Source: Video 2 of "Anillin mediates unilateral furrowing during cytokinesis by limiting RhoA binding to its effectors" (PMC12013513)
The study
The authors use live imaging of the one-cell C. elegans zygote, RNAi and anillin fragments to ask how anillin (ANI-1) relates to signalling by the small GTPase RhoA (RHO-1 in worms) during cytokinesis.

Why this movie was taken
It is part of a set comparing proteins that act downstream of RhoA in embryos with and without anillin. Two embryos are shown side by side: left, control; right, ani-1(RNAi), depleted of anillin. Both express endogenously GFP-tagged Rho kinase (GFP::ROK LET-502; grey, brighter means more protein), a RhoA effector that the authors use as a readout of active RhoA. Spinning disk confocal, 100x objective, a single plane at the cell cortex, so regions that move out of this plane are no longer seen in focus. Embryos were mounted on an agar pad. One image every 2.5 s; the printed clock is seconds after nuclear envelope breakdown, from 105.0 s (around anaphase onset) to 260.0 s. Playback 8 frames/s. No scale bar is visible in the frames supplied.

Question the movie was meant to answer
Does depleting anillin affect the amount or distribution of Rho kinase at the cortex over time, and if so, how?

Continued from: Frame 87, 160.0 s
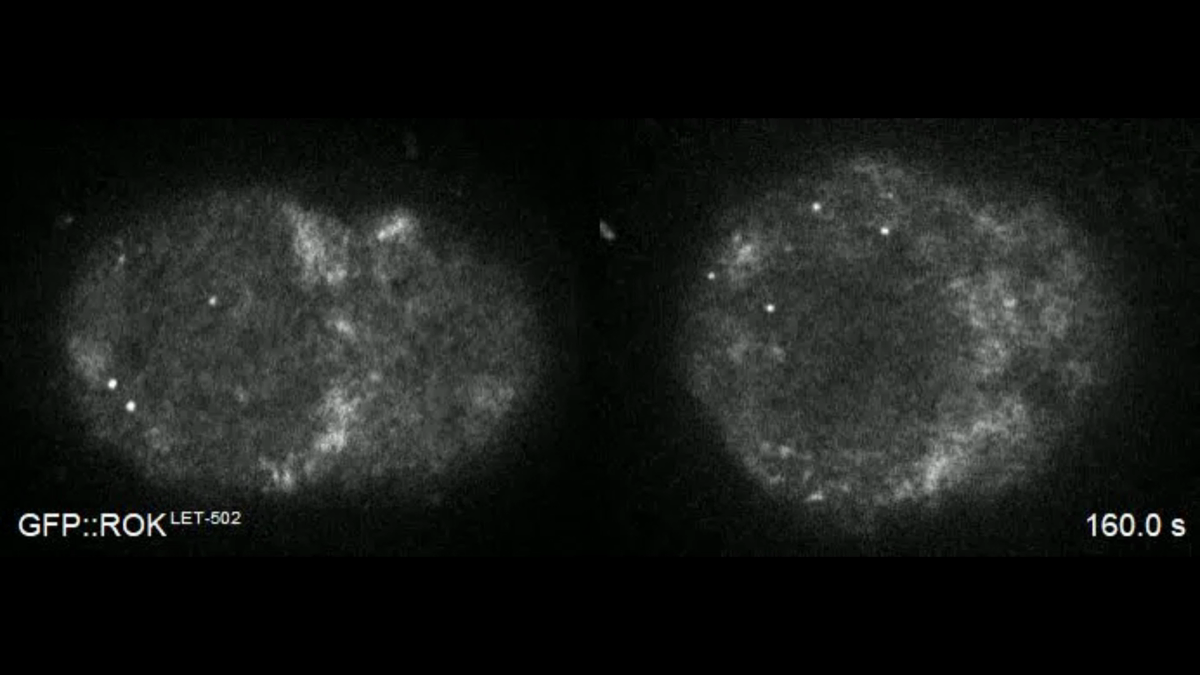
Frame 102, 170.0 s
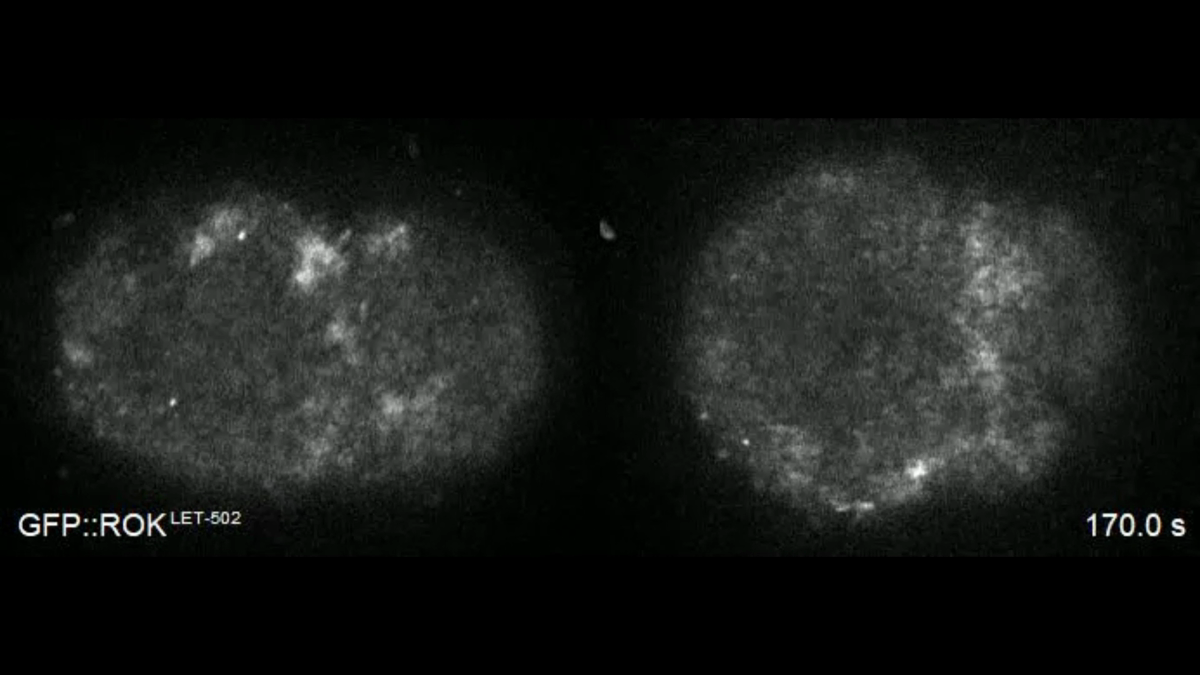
Without anillin, the RhoA zone is now narrowing, so anillin is not strictly required for focusing it. Rho kinase is still a patchy, wide meshwork at 162.5 s and flares as a short bar within the band at 165 s. By 170 s the bar has broken up and the kinase forms a more continuous strip across the cell, still looser than the control's line at its tightest. Patches near the far end and along one flank fade, so pulse inhibition is probably trimming stray activity, perhaps with flow gathering the rest. A slight shoulder where the strip meets that flank may be early furrowing, favouring delay over outright failure.

In the control, the cluster at the furrow lip compacts by 165 s and persists, as contraction or a sustained RhoA pulse would produce. The central focus strengthens, then loosens by 170 s, while the opposite cluster fades. New patches ignite outside the line on both sides, so anillin does not prevent off-zone firing, and the difference in confinement is currently small.

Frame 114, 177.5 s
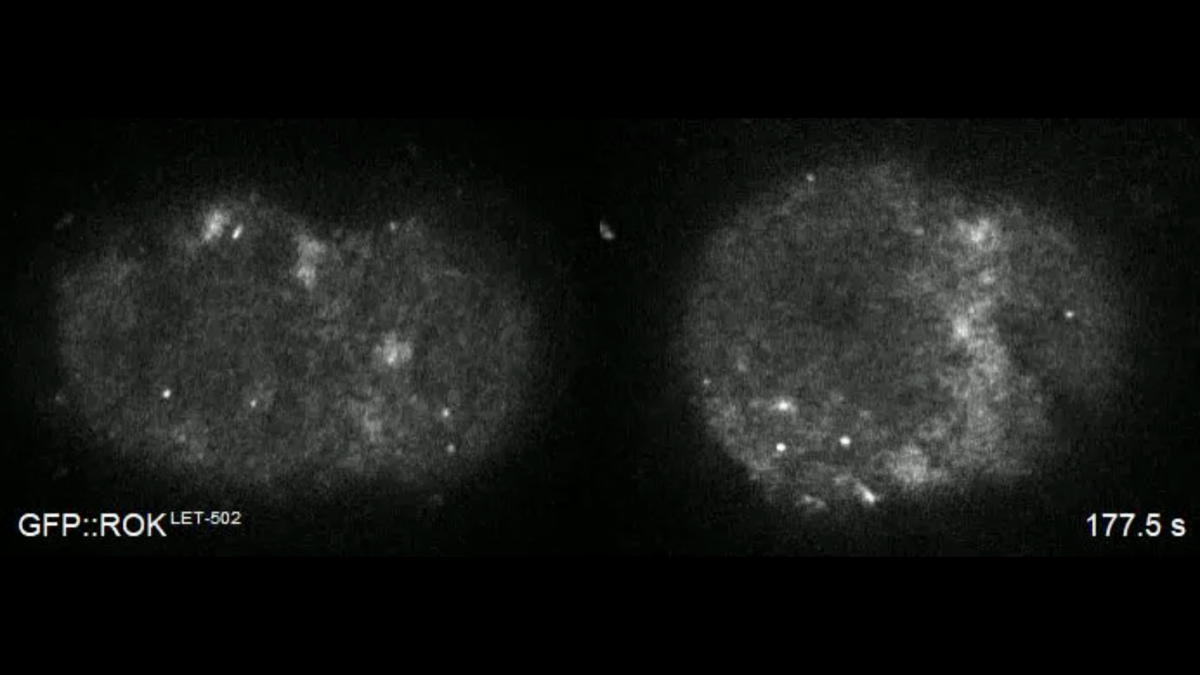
Without anillin, the zygote now holds the more continuous RhoA zone of the two, with Rho kinase forming a bent strip from flank to flank. A flank cluster extends by 172.5 s into an oblique strand reaching the strip. The strand thins by 175 s, and by 177.5 s only a rounded patch near the strip and a short rim streak remain. Kinase riding on an actomyosin bundle, or a RhoA pulse sweeping along the cortex and then being inhibited, would both fit. The strip outlasts it, so the equatorial cue is probably sustained while pulses feed in and fade. The shoulder has not clearly deepened, so a delayed furrow remains unproven.

In the control, the lip cluster and the patch outside the line shrink, the central focus fades, and a compact focus ignites beside the line between 175 and 177.5 s, leaving a gapped zone. The whole control cell dims by about a quarter at 172.5 s, cytoplasm included, and its outline shrinks, then it only partly recovers. The control has therefore probably moved out of focus, and its weaker kinase cannot be read as less RhoA activity.

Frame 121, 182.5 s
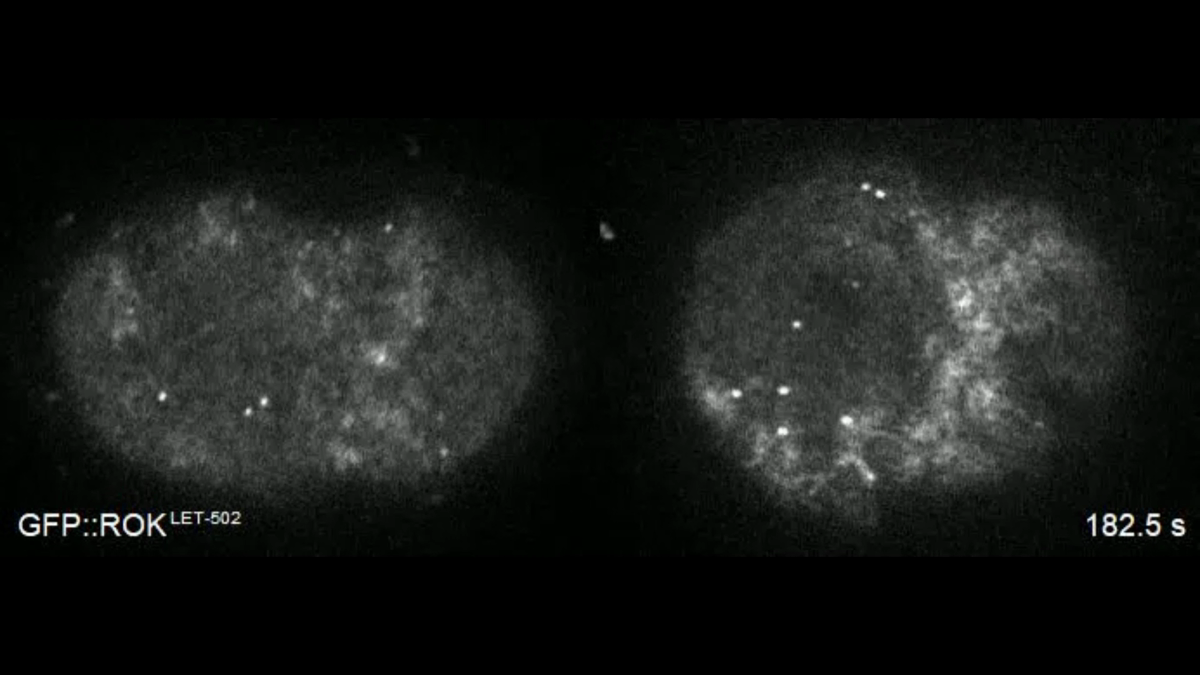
Without anillin, RhoA activity is rising again around the zone, and the cell now appears to begin furrowing there. Rho kinase brightens at 180 s and breaks from a smooth strip into a coarse network. By 182.5 s it also fills cortex on the indented-end side, while most of the opposite half stays dark. This one-sided spread fits new RhoA activation at the zone's edge, though kinase-rich cortex folding or rolling into the plane could contribute. The flank shoulder has become a clearer notch where the zone meets the rim, supporting delay over outright failure. The rounded flank patch loosens into a mesh with fine strands, perhaps kinase along actomyosin bundles.

In the control, the furrow-lip cluster and the patch outside the line fade, the central focus compacts at 180 s then weakens, and a streak appears near the far end. The cell's overall brightness recovers by 182.5 s while its foci weaken, so part of this fading is probably real. Kinase-rich cortex now covers nearly four times as much surface without anillin as in the control, while the width of that zone fluctuates with pulsing.

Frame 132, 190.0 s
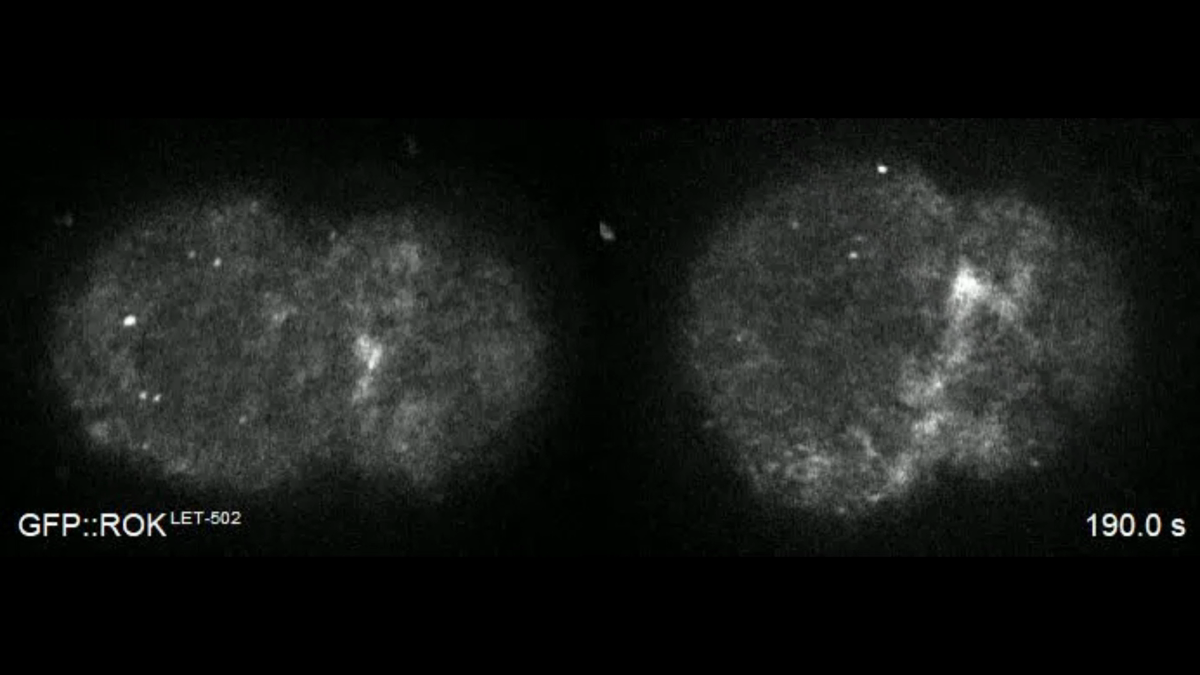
Without anillin, the broad RhoA zone is condensing again into a narrow oblique line as the furrow advances. Rho kinase fades from the coarse network on the indented-end side, gathers into two compact foci at 187.5 s, and by 190 s forms a thin, nearly continuous strip with a short side branch. Fading around a brightening line fits inhibition of stray RhoA activity combined with myosin-driven gathering of kinase-rich cortex; infolding could add brightness. The flank notch deepens and a second appears opposite, so furrowing without anillin is now clear. The fine strands near that flank mostly fade, but scattered kinase persists along the rim there.

In the control, the weak central focus strengthens and elongates along the division line into a short bar, while the far-end streak fades. Notches now face each other across both flanks. Both zygotes can therefore focus the zone, but the anillin-depleted one keeps a longer, brighter line. Because the control's flanks may have left the plane, that excess remains provisional.

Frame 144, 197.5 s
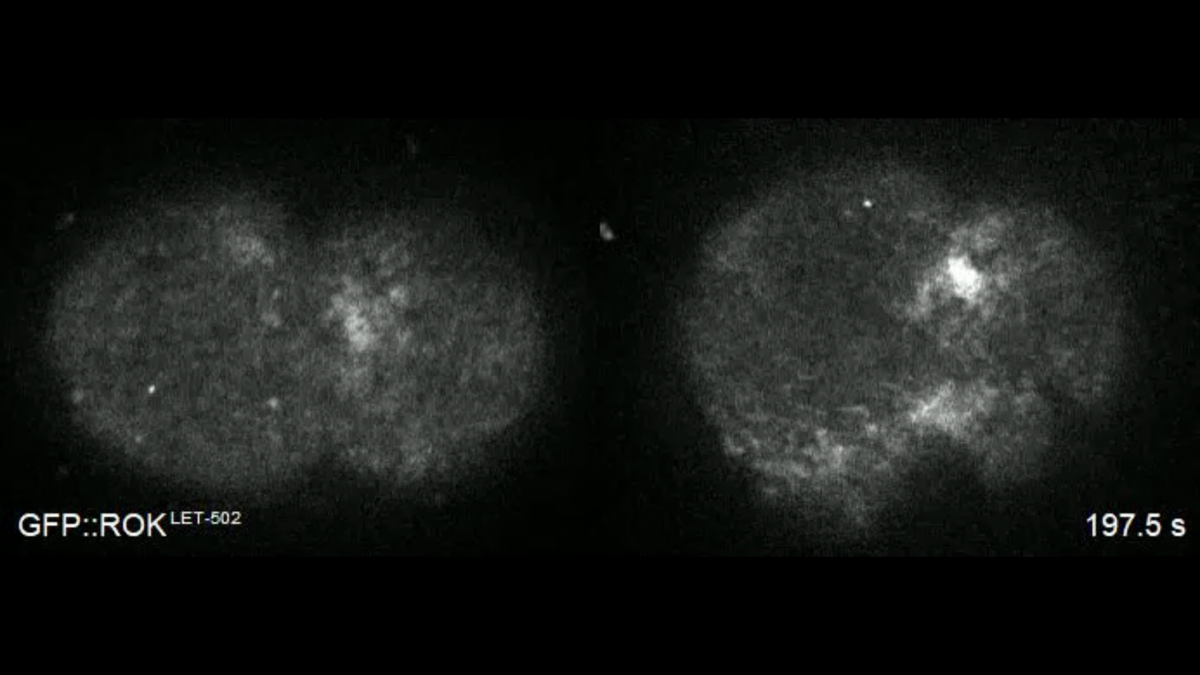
Without anillin, the narrow RhoA line breaks up within 5 s, leaving two centres of Rho kinase while the furrow keeps advancing. One end of the line rounds into a bright focus at 192.5 s as the middle fades. By 195 s the focus has short radiating arms, as if actomyosin were drawing kinase-rich cortex inward, though a spreading RhoA pulse could look similar. The opposite flank notch deepens, and by 197.5 s kinase gathers at its tip, where contraction would fold and concentrate cortex. Pulse inhibition could explain the gap, as could the middle sinking out of the plane; weaker cross-linking without anillin may also let the zone split. A rim patch outside the zone flares at 195 s, then loosens into fine strands.

In the control, the bar lengthens into a line by 192.5 s, then loosens into a broad, dimmer cluster by 197.5 s. Focusing is thus transient in both zygotes, and the longer line without anillin was momentary. Its foci remain brighter, however.

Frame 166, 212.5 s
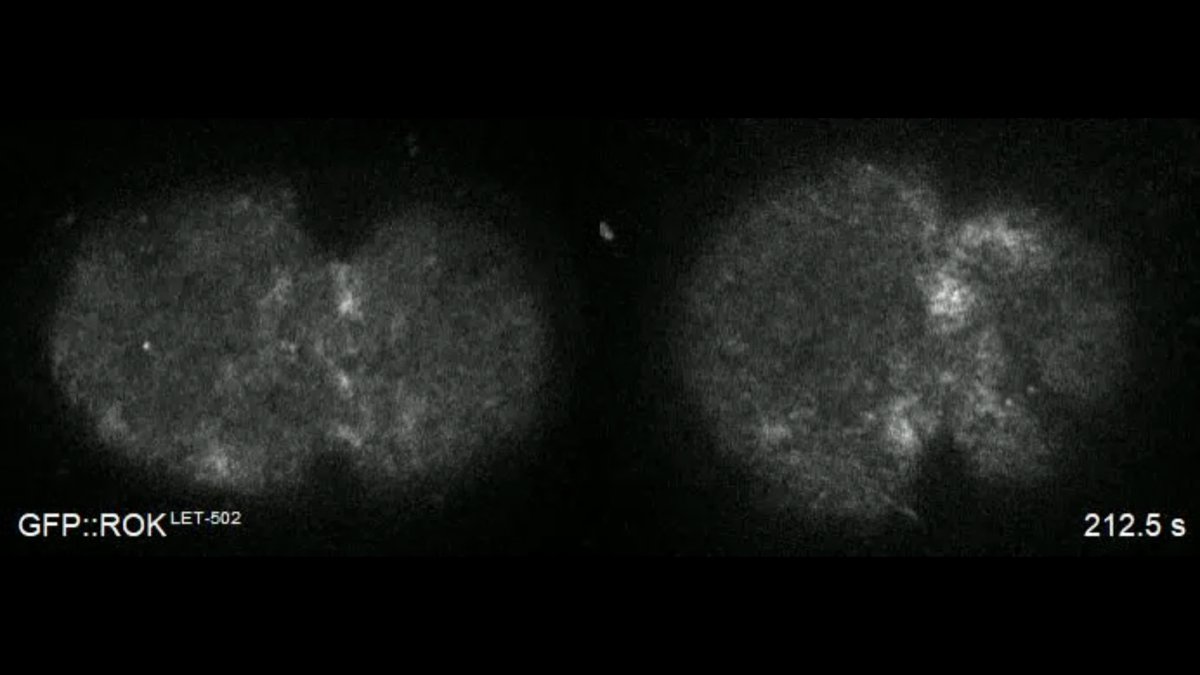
Furrows advance in both zygotes while RhoA activity inside the zone keeps turning over. Without anillin, the two Rho kinase centres persist for about 7 s, and weak signal bridges the gap from 200 s. A rounded patch then grows between them as both fade, brightening by 212.5 s, while kinase spreads along one furrow lip and gathers beside the opposite notch. The refilled gap weakens my suggestion that poor cross-linking had split the zone or that its middle had sunk out of the plane; local RhoA inhibition followed by fresh activation fits better, though drifting kinase-rich cortex could contribute. The rim patch outside the zone fades, so stray pulses still end without anillin.

In the control, the loose cluster compacts by 200 s, splits into small foci as the notch deepens toward it, then gives way to a thin, broken line between the furrows. A faint parallel strand and new flank patches flare nearby. Kinase remains stronger and more spread without anillin, but the difference has narrowed.

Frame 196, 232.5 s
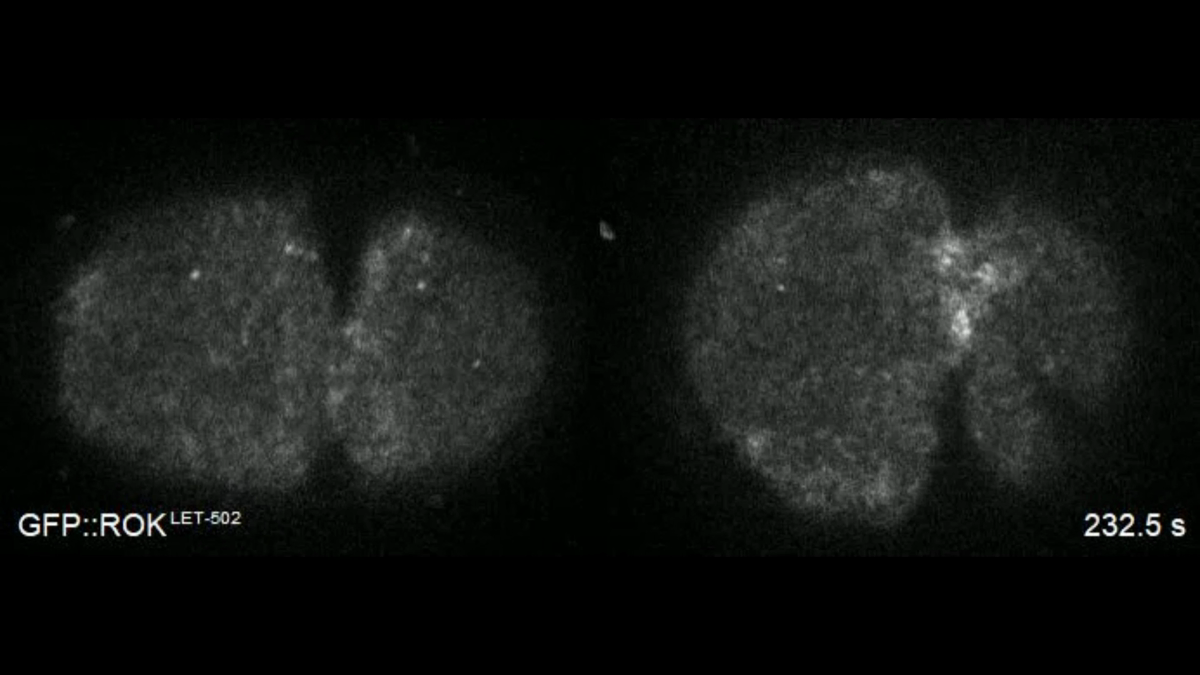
Both furrows cut deeper through the imaged cortex, each mainly from one flank, and the zygotes diverge: the control's Rho kinase zone fades while the anillin-depleted one persists. In the control, the strand parallel to the division line compacts into a bright focus by 217.5 s and disperses by 225 s. The deeper notch advances by roughly a sixth of the original cell width while the opposite one barely moves, leaving a bridge over a third of that width with only weak kinase along the furrow lips. RhoA activity may be falling there, but the contracting ring has probably carried active cortex below the plane.

Without anillin, one notch likewise advances about three times as far as the other, so uneven furrowing at this surface does not distinguish the embryos. A patch just ahead of it opens into a loop by 222.5–225 s, then condenses into a bright focus at the furrow tip by 232.5 s, as expected if contraction gathers kinase-rich cortex, though a renewed RhoA pulse would also fit. Rim pulses outside the zone at 217.5 and 227.5 s fade within about 5 s, so inhibition still works. The gap I called narrowed has widened again, but differing furrow depth limits this comparison of amount.

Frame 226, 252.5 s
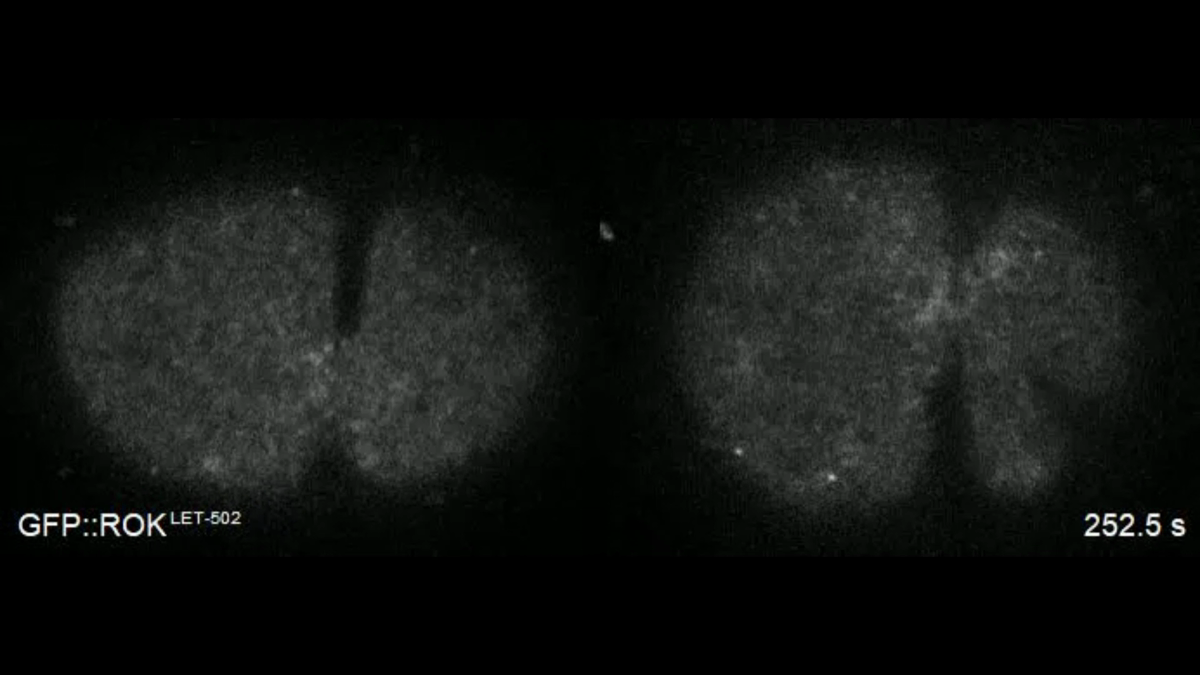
RhoA activity is now waning, or being carried inward with the furrow, in both zygotes. Without anillin, the bright Rho kinase focus at the furrow tip holds until about 237.5 s, gathers into a bright bar ahead of the tip at 240 s, then loosens into an open, curved patch by 245 s. The opposite notch cuts into this patch at 245–247.5 s, leaving kinase on both lips, and by 252.5 s only faint streaks remain. The leading notch hardly advances until 250 s, so ingression has switched sides for a while, then it moves on again. RhoA inhibition could explain the fading, as could contraction drawing active cortex below the plane.

In the control, one notch lengthens into a narrow cleft between the daughter cells. A small cluster gathers ahead of it at 245–247.5 s, then weakens, so its zone had not simply shut off. Off-zone patches flare and fade within 5–10 s in both embryos, as pulsed RhoA would.

The divergence I described at 232.5 s was therefore partly timing: the anillin-depleted zone stays brighter for longer, then fades too.

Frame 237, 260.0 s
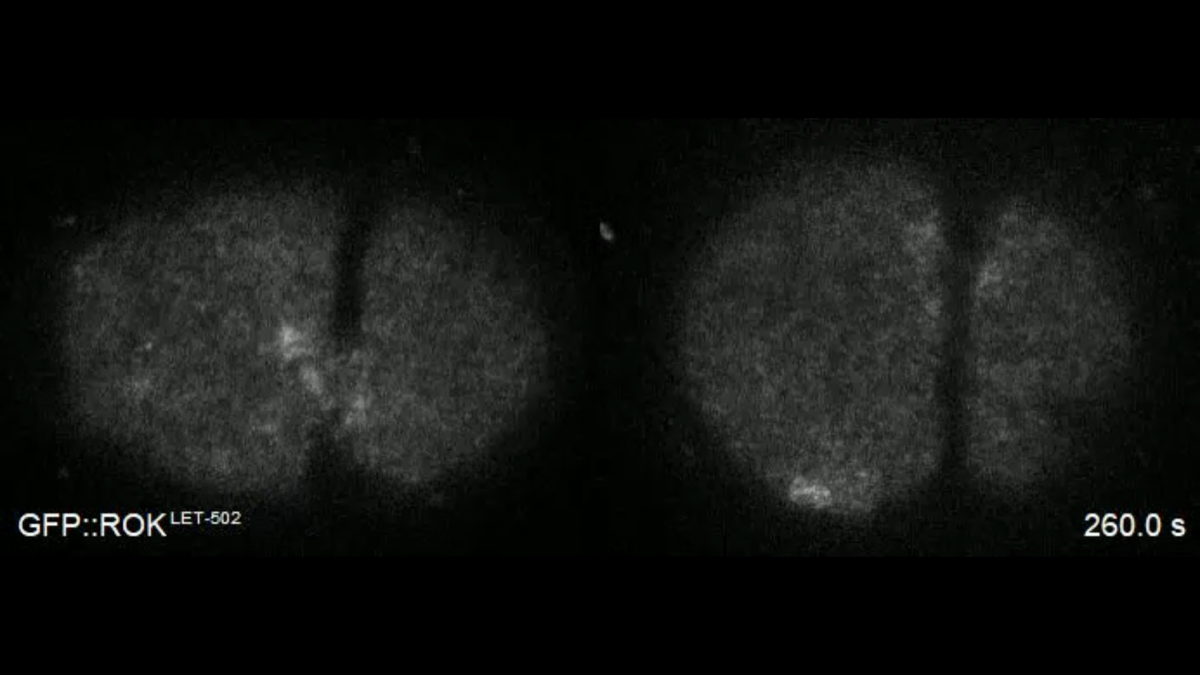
Without anillin, the furrow now cuts right across the imaged cortex, while the control keeps a bridge, about a quarter of the original cell width, in which Rho kinase recruitment revives. In the anillin-depleted embryo, the opposing notches join into a cleft between 255 and 260 s and the kinase left on its lips fades. Furrowing at this surface thus proceeds after anillin depletion, but deeper ring closure cannot be seen. In both embryos the larger daughter, the future anterior cell, lies on the far side of the off-centre zone. In the anillin-depleted one, a round patch and a broad rim patch appear there by 255 s and compact by 257.5 s. The round one is gone by 260 s and the rim one shrinks to a bright focus, as expected if RhoA pulses trigger local contraction and are then inhibited. The indentation in the smaller daughter also relaxes.

In the control, diffuse kinase around the bridge sharpens by 257.5 s into an oblique string of foci and a lip cluster, then loosens slightly. The control's zone has thus reignited, and at 260 s its kinase-rich area exceeds the anillin-depleted embryo's for the first time, because one furrow has already sunk from view while the other has not.

